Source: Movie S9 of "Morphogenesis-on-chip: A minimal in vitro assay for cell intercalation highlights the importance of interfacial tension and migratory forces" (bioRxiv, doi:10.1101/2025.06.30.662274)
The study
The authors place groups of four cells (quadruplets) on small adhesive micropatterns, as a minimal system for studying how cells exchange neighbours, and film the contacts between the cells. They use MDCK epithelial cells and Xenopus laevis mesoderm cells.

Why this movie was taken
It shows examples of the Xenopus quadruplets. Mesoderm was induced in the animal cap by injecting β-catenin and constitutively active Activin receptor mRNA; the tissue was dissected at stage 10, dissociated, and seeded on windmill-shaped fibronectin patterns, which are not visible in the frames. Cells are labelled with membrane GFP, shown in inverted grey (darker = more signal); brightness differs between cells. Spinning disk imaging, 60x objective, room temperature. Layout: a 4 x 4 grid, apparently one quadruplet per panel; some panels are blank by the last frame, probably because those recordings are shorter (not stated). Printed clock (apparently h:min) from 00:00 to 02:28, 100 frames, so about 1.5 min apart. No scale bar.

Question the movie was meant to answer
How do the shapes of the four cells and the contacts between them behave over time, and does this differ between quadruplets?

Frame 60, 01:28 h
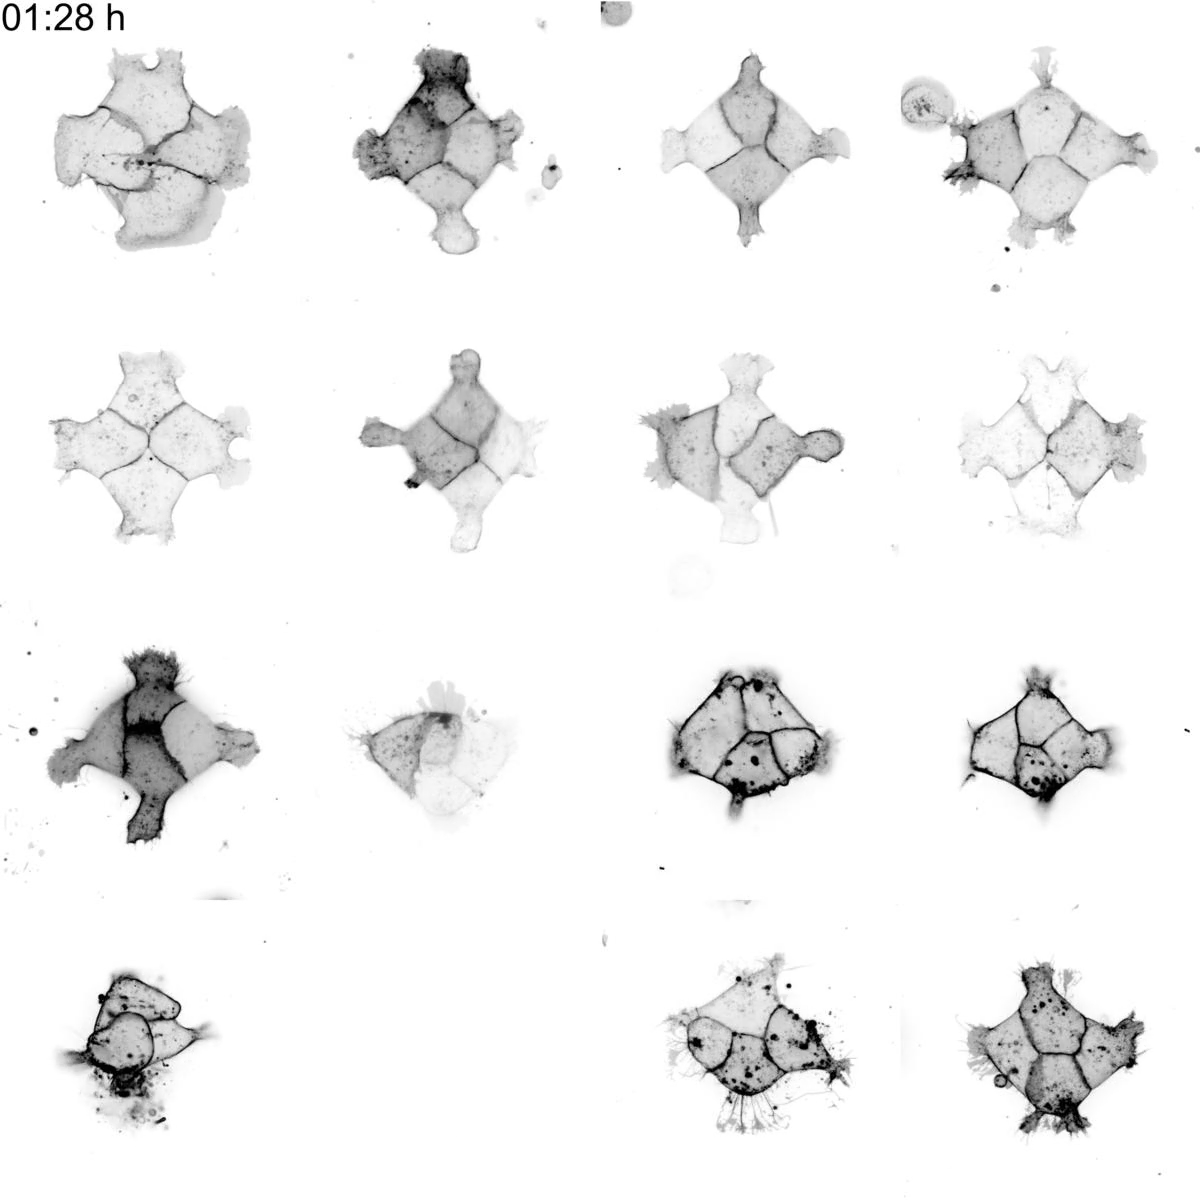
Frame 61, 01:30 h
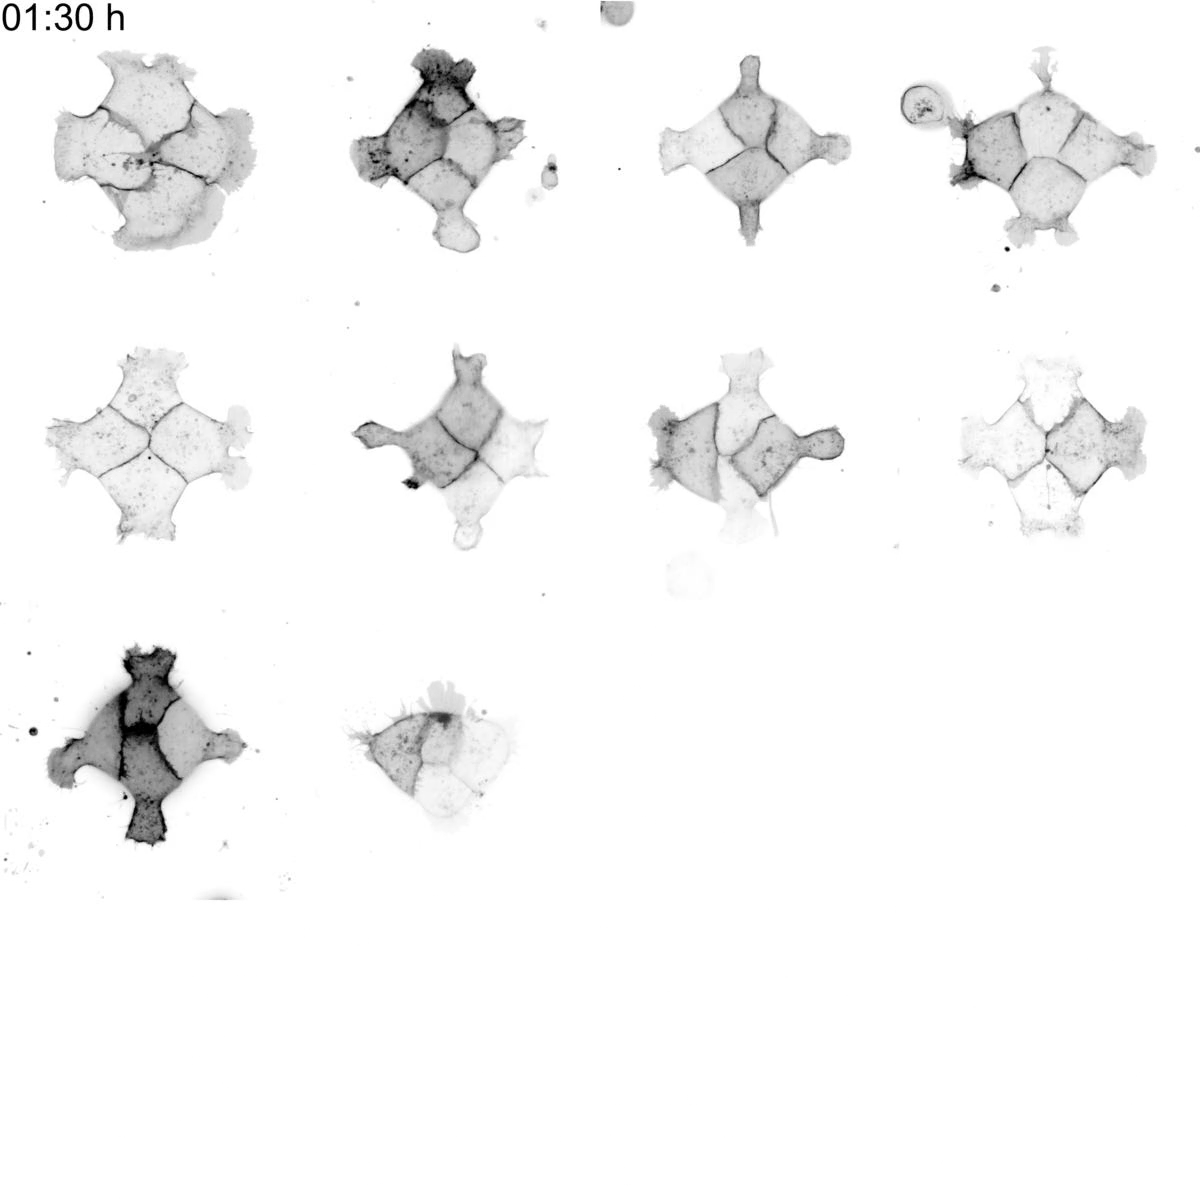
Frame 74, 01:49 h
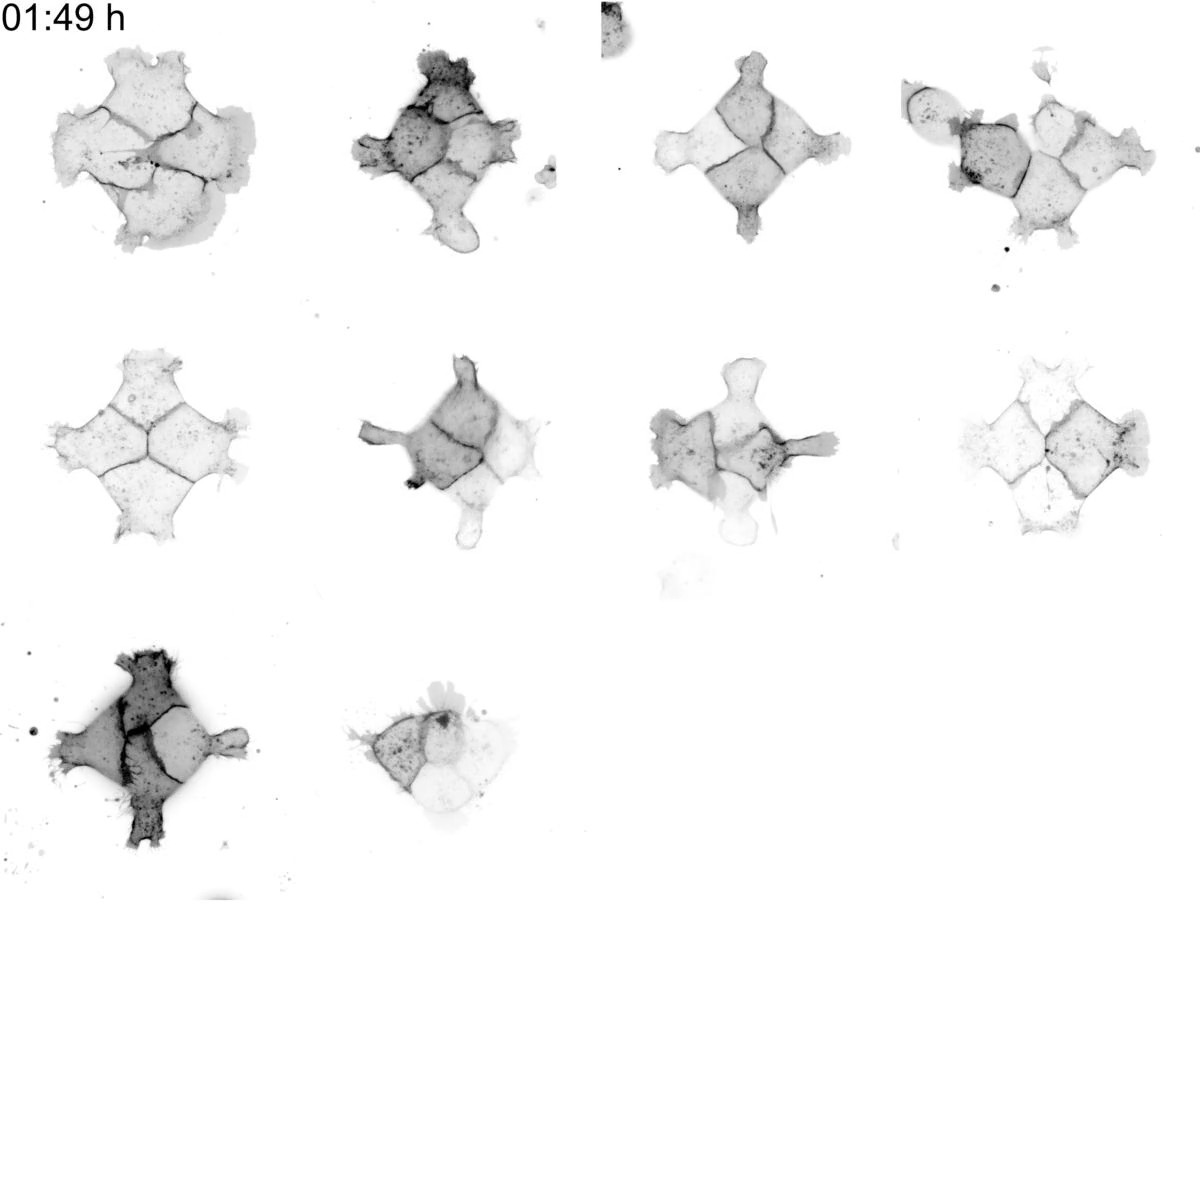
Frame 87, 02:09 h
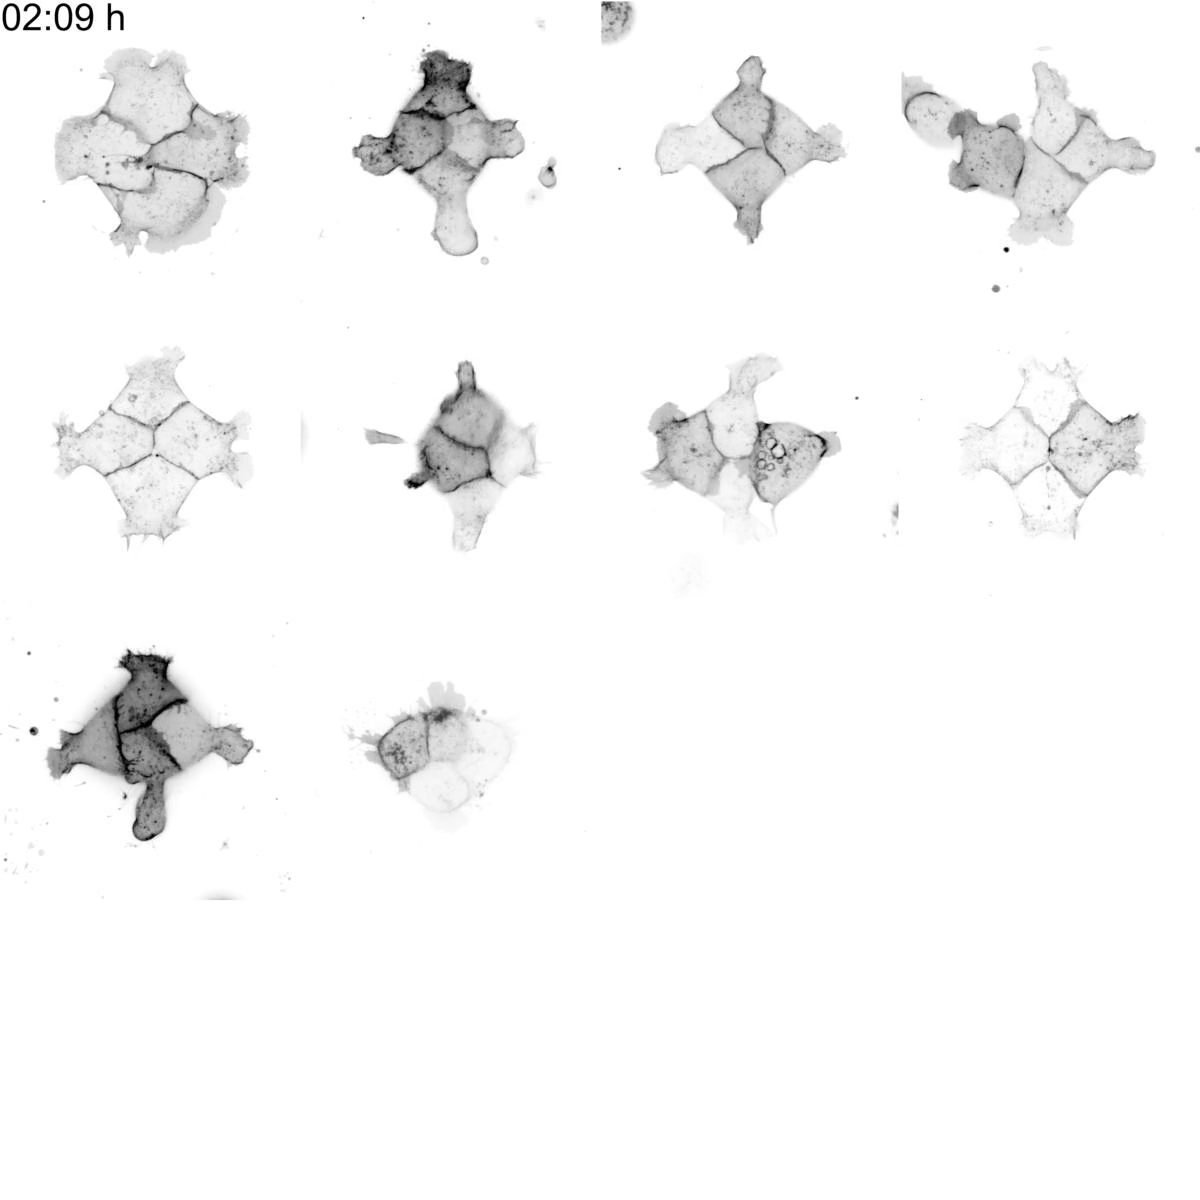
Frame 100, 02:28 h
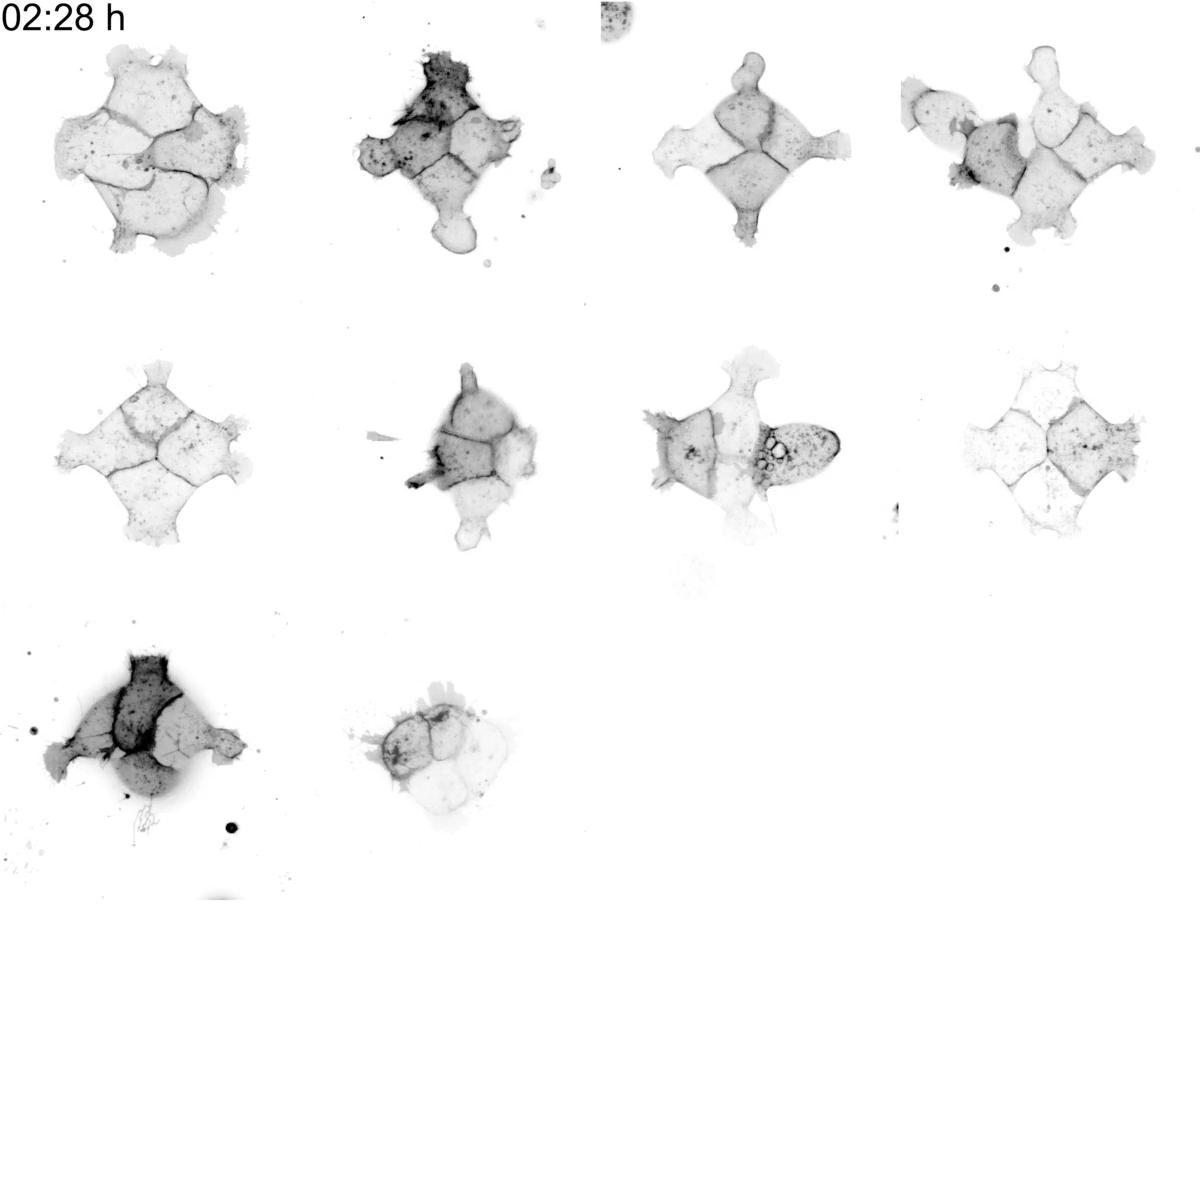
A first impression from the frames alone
A neighbour exchange completes and then reverts within about a quarter of an hour. Seen: after a long wait with a very short upper-lower junction, the left and right cells meet at about 01:45 (frame 71) and share a junction. By about 01:58 (frame 80) the upper and lower cells are joined again, and that contact is broad by 02:09. Inference: the new junction never became stable, so vertex resolution may be separable from junction stabilisation, for example because cadherin-actin coupling lagged behind geometry. The right cell's thinning arm may have briefly tipped the force balance. Overlap and weak label in the upper and lower cells make it possible that the junction was only an overlap in the imaged plane.

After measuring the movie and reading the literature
A neighbour swap undone within fifteen minutes
In one group of four frog mesoderm cells, the left and right cells meet between the upper and lower cells for about 12 minutes while the right cell's outline shrinks, and the original arrangement returns as that outline recovers; the authors' plotted trace that best matches this group stops about six minutes before the return.

This is one event in one quadruplet, and the test that matters most, z-sections, cannot be run on this film. Traction, myosin and cadherin were not shown for it, so cause is untested.

What is seen: four frog mesoderm cells sit on a windmill pattern, the upper and lower cells sharing the central contact. That contact shortens to about 12-17 px and waits there. At frame 71 the right cell meets the left, and for eight frames, about 12 minutes, a left-right boundary of 18-26 px stands between the upper and lower cells. By frame 80 those two have rejoined, and their contact later exceeds 30 px. No image jump explains it. The first reader's observation holds for the imaged boundaries.

The proposed explanation, a junction that failed to stabilise, is not supported. The new boundary carries as much membrane signal as an established one, and membrane GFP says nothing about cadherin. What changes at the same time is the right cell: its projected area falls 28% and recovers, the only such dip in the film after the first frames, with the best match at zero lag. I favour one contraction and re-spreading cycle, which the paper's rule for non-contacting cells would allow. Evidence against it: order is unresolved, area and contact do not covary frame to frame in frames 1-69 (-0.04), and the upper cell's window, partly contaminated by right-cell pixels, gives a similar correlation (-0.84).

The strongest rival is overlap. Beside the new boundary runs a strip, brighter than the right cell's neck by about one pale cell's signal, in the place of the old upper-lower bridge. Those cells may have stayed joined above or below. A flange of the left cell could also make it.

Reversible exchange is known. The paper says and plots that MDCK junctions go back and forth, Movie S6 marks a brief example, three mesoderm traces flip briefly, and fly notum exchanges are reversible (PMC5703647). What I did not find plotted is this mesoderm reversal. Trace T6 matches the panel (r=0.97, though frame 70 differs in sign), flips at 104-105 min and ends at 111 min, while the panel runs to 148 min. Its plotted record ends as a completed exchange about six minutes before it is undone. The match is my inference, the other 20 traces were not correlated, and routine trimming is plausible. It is a small caution about the count of six of 21, not a new behaviour.

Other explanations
1. Partial-height overlap (about 35%): a right-cell lamella covered a surviving upper-lower bridge. For: strip with about one pale cell's extra signal, between the two pale cells, where the bridge had been; lamellae overlap the lower cell throughout. Against: dark straight LR line with sharp three-way vertices at frames 76-77; a left-cell flange could also make the strip. Needs z-sections; the Methods passages read mention no stack or projection.
2. Failed stabilisation of a nascent junction, the first reader's idea (about 10%). For: the contact did not last. Against: membrane signal is not weaker than at an old junction. Membrane GFP does not report cadherin, so it is untested, not excluded.
3. Declining health of the right cell, which could underlie any of these. For: granules crowd at the arm base in frames 71-77, vacuoles from 81-82, arm absorbed later. Against: vacuoles follow the reversal.
4. Drift, focus or splice (about 3%): a check argues against.

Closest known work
Nearest: PMC5703647 (Curran 2017, passages opened). Fly notum neighbour exchanges are reversible, quartets exchange repeatedly, lost junctions reform, and Rok RNAi raises the chance of reversal. Same: an exchange completes and reverts. Different: large epithelium, junction fluctuations. Left as new: only this mesoderm case, with the area dip of one flanking cell.
PMC4775222 (passages opened): new germband edges elongate and shorten in pulses anticorrelated with contraction of anterior and posterior cells. Same: new-contact length linked to contraction of the cells beside it. Different: about 2 min cycles with net growth, no full reversal in the passages read.
PMC11500814, PMC8211246 (search abstracts only, not opened): vertex models of stalled or delayed exchange.
The source preprint (opened): back-and-forth exchange in MDCK, brief flips in mesoderm traces.

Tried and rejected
First zoom was blank through a scaling error and was redone. Watershed in frames 81-87 replaced by eye reading. Drift, focus and splice rejected. Vacuolation as trigger of the reversal rejected on order. Lag test did not resolve whether area leads or follows. Row 3 column 1 and row 4 column 1 gave no clean second reversed case. Searches found no mesoderm report of a reversed exchange among the results returned.

